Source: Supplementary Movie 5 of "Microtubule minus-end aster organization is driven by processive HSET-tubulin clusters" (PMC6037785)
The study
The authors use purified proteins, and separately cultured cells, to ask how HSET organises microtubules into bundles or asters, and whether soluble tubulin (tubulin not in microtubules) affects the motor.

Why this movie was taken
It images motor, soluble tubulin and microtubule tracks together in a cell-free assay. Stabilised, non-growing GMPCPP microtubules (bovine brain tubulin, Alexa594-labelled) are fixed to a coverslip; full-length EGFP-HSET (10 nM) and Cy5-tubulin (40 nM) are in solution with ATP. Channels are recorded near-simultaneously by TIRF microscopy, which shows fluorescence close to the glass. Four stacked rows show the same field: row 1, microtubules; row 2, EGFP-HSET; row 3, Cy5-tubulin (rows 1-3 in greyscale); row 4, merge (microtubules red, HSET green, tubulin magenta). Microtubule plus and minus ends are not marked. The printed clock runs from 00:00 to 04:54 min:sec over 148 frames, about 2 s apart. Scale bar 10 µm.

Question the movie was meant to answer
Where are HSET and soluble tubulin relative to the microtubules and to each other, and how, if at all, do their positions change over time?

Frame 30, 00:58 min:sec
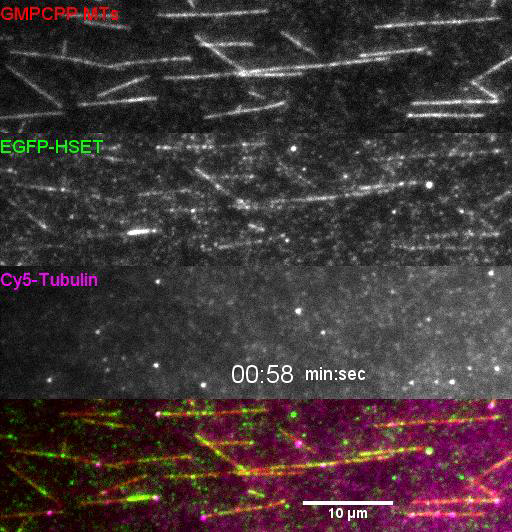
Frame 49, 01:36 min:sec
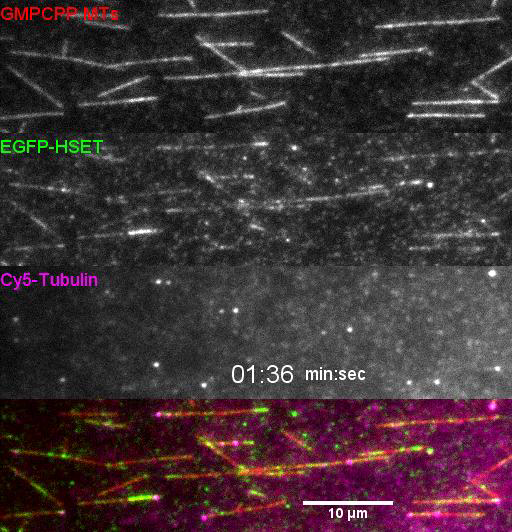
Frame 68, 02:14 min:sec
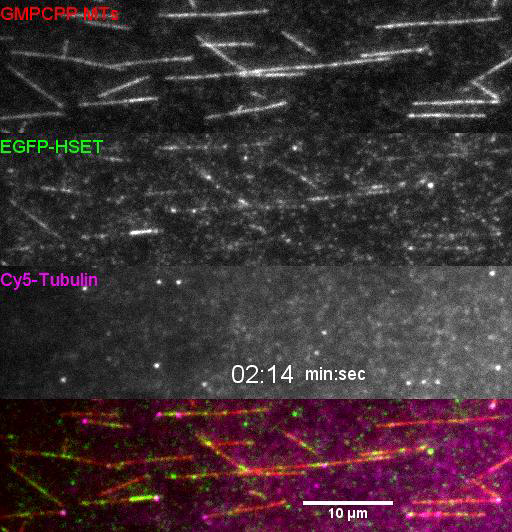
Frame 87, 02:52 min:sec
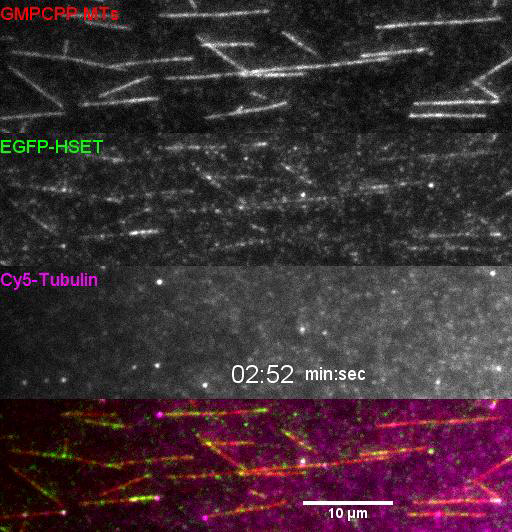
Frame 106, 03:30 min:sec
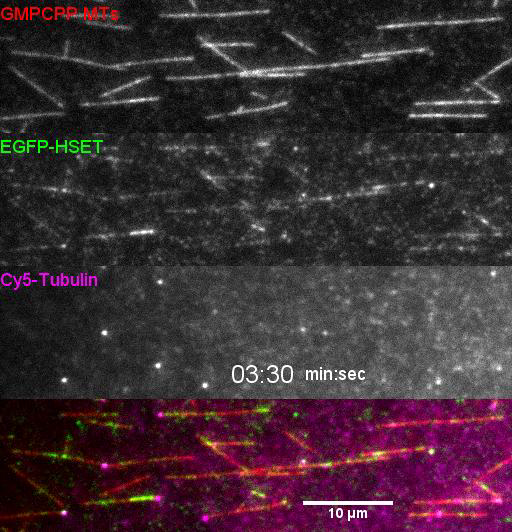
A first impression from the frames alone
Tubulin complexes pause at a microtubule end, then restart along the second microtubule. Seen: one punctum runs to the end by frame 23, pauses about 12 s, then travels about 9 µm on the second microtubule. Another waits from about frame 67 to 118, then leaves the same way. Inference: the complex has more than one microtubule-binding site, so it can hold an end while engaging another lattice. The same geometry would let HSET-tubulin complexes pull minus ends together into asters. The very different waits suggest that release from the end, not binding to the second track, limits transfer.

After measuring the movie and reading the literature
Motor cargo changes tracks at microtubule end
In one movie, one bright tubulin spot carrying some motor signal ran to the end of a microtubule, stopped about 12 seconds, and then ran about 10 micrometres along a second microtubule touching that end; a fainter spot may have done the same, while two other arrivals at similar junctions did not.

What cannot be settled comes first. Microtubule polarity is unmarked, frames are 2 s apart, both tracks are fixed to glass, and no other opened movie has a usable junction. So mechanism, pulling and aster formation are untested. The count is small: of four arrivals seen at three suitable junctions, one clearly changed track, one probably did, and two did not.

HSET is a minus-end-directed motor that forms clusters with soluble tubulin; these walk along microtubules and dwell at minus ends. The clear event, punctum A, moves left at 9.1 µm/min, stands still within 30 nm for about 12 s at the end of its microtubule, then runs about 10 µm along a second one. It is present in every frame, keeps similar brightness and leaves nothing behind; HSET signal travels with it. One object changing tracks is the simplest reading. The junction is an end resting on the side of the second microtubule, not two ends meeting.

Some measurements point the other way. A runs 1.6 times faster after the junction, although B moves at ordinary speed on the same track, and A loses about 18% of its signal at the pause. Punctum B stops 0.4 µm short, fades to about noise for two frames, reappears at the end, waits until frames 118-119, then leaves with lower amplitude; no HSET was detected on it before the pause. It may be one object or two. A third punctum, C, lands at the same site at frame 106 and leaves at once while B stays, so the first reader's own refuting scenario does occur there, though it does not explain A.

The inference of several binding sites fits the paper's estimate of 2-6 motors per cluster, but the movie cannot separate a two-site hold from quick rebinding, or from a cluster already on the second microtubule and blocked by the overlying tip. Two unequal waits do not show what limits transfer; published end dwells average 25 s and range from immediate loss to near 120 s.

The paper shows transport, clustering and end dwelling, and draws clusters carrying cargo microtubules; I found no spot changing tracks in the text or in Fig. 2 and Supplementary Fig. 2. Track switching with end dwelling is known for Kif15 and mentioned as unpublished for dynein complexes. What remains new is one clear example, and one probable, for a kinesin-14 with tubulin cargo. This is a lead for a junction count, not an established mechanism.

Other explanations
(1) Swap: one spot leaves or bleaches, another lands. For: C landed at this site; B's 4 s gap and 0.4 µm jump; A's faster speed after. Against: A's continuity and brightness. About 0.1 for A, about 0.5 somewhere in B's history.
(2) The cluster is already on MT2 and is held by an obstacle, the overlying MT1 tip; the two are unresolved for about the last 1 µm. For: A and late B pause at the same place; C, starting there, did not pause. Against: dwelling at plain ends is common. About 0.25; not separable here.
(3) Release and rapid rebinding within one 2 s frame, needing no two-site hold. Against: no jump at departure of A. About 0.2.
(4) Tubulin without HSET. Against for A and C: HSET excess. Open for B, where HSET was not detected before the pause.
(5) Drift, repeated frames, display: drift corrected, no repeated frames. Rejected.

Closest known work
Nearest kind: PMC3965211, Kif15 (opened, passages): tetramers dwell at ends (18.8 s median) and about one in five switches track at an intersection; cites kinesin-1 rarely doing so. Differs: plus-end-directed single tetramers, no tubulin cargo.
PMC6037785 (opened): same clusters, end dwelling and aster model; no track transfer found.
PMC3985186, dynein RNPs (opened, passages): about 70% of unidirectional encounters pause at the minus end; switching at intersections mentioned as unpublished observations. Differs in motor and cargo.
PMC3573032 (opened, passages): simulation of cargo switching with motor number and filament separation.
PMC11812572, NuMA-dynein (opened, abstract passage only). PMC6198040, HSET networks (abstract only). PMC13159102, HSET and CDK5RAP2 (opened by keyword; no track switching found).
Left as new: one clear example, and one probable, of a kinesin-14-tubulin spot going from an end to another lattice.

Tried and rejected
Looked for transfer on 16 microtubule paths: seen only at the left junction. V-shaped junction at right: one clear arrival (f33-40) vanished at the tip, although later spots run away along the other arm. Dweller at (498,102), touching a track on which a spot runs away: stayed f20 to about f134 and faded without leaving as a mover. Whether it gave off the spot that starts nearby at f33: its signal went 144, 136, 126, then back to 142, so no lasting drop and no support. 'Very different waits mean release limits transfer': rejected as a conclusion; two waits, one perhaps composite, both inside the published dwell range. Arrivals at plain ends were not counted systematically.

